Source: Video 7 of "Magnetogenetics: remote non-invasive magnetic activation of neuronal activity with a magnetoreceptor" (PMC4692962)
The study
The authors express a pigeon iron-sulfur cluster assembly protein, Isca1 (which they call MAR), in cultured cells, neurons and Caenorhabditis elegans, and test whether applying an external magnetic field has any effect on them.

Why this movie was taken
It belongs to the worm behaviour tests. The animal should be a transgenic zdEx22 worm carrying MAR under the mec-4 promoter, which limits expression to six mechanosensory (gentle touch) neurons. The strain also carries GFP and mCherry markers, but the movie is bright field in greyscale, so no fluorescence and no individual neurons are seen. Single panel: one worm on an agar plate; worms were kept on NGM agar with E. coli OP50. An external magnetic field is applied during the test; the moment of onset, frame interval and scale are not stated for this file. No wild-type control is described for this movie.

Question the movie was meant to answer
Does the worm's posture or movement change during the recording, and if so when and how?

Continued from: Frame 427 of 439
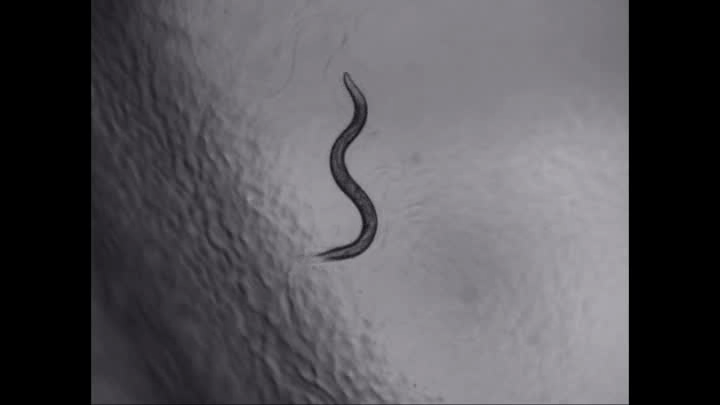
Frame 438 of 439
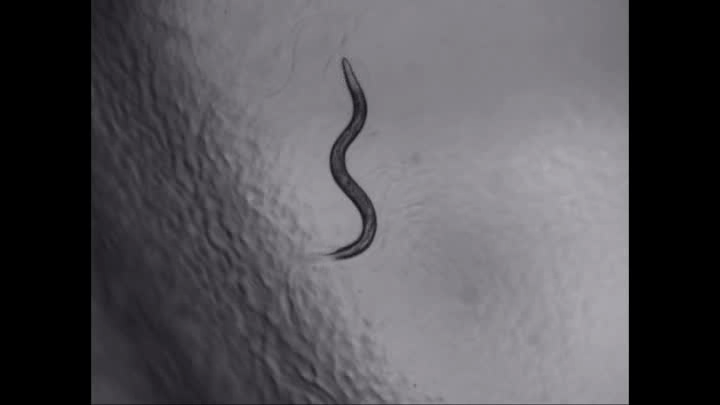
The worm keeps crawling forward with the field label gone, but slowly and in steps, so AVB and B-type motor drive probably persists without becoming steady. The head extends slightly and straightens by about frame 433 while the trunk barely moves. The tip then flexes sharply to one side at 436 and straightens again by 438, when most of the forward threading occurs: the tail draws out along its groove and the net advance reaches roughly 6% of body length. The quick flex is confined to the tip, so head motor neurons such as RMD probably produce it, much as in foraging.

Progress slows even though a deep neck bend has just formed, which weakens my suggestion that head curvature largely determines how well forward crawling continues.

No reversal follows this second field removal. Two sustained reversals after two onsets suggest a field-linked response in this worm, but attributing it to MAR or the touch neurons needs controls.

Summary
This worm crawls by passing dorsoventral muscle bends along its body. Command interneurons select forward drive (AVB/PVC, B-type motor neurons) or backward drive (AVA, A-type), and gentle-touch neurons can bias that choice. None of these cells is visible here, so their roles are inferred from other work.

Before the field, the worm backed slightly, paused and moved forward (frames 1–58). After the label appeared at 59 its trunk stayed still, then it reversed from frame 72, in bouts, by about half a body length. Backing ended near 164 with head unhooking and a slight forward slip, before the label vanished at 177. The worm paused, slipped back by a few percent, crawled forward intermittently (about 244–320) and stalled. After the label returned at 337, it reversed again from about 348, retreating about two fifths of a body length by 384. It then went forward, hesitated near 400 and was crawling steadily forward from about 404, before the label vanished at 412, and was still advancing at 438.

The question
Yes, posture and movement change, and the movie shows this clearly. Sustained reversals start about 13 frames after the first onset (72–164) and 11 after the second (348–384), while body bends stay nearly fixed on the agar. With no field marked, backing never exceeds about 3% of body length before the first onset or 6% between the two periods. Both reversals end with the field still marked on, and neither removal triggers an immediate change.

Whether the field acts through MAR is answered only partly. The repeat suggests a field-linked response, but with one worm, two onsets, uncertain timing and no control, it cannot exclude chance, magnet vibration or heating. It does not show that touch neurons were activated. In other work, MagR (Isca1) alone gave no calcium response to magnetic stimulation in HEK cells or neurons (PMC5352684). A native magnetic sense in *C. elegans* has been reported (PMC4525075) and disputed (PMC5898909), so wild-type controls matter.

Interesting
The second reversal was shorter (about 36 frames against 92) but faster on average, because the first contained long pauses; both ended under a maintained field. This could mean touch-cell adaptation, habituation or chance. Confidence is low with two trials. Repeated onsets with calcium imaging of ALM, AVM and PLM, alongside wild-type, *mec-4* mutant and sham-magnet worms, would separate these.

During the second reversal, head swings appeared mainly in pauses (about 354–360 and 366–370) and not in clear backing. RIM tyramine may suppress them only while reversal drive is strong. Confidence is moderate for the pattern and low for the mechanism, because pauses are brief and the recording repeats frames. Head-bend tracking in *tdc-1* or *lgc-55* mutants would test this.

Neither reversal led to an omega turn, and the worm resumed roughly its earlier heading (177, 438). In other work, touch-evoked reversals of four or more body bends usually end in omega turns, while short ones end in shallow head bends (PMC3614513). Both retreats here were half a body length or less, so the missing turn is probably ordinary for their size and says little about the trigger. The absence is clear. Turn frequency could be compared with length-matched spontaneous and touch-evoked reversals.

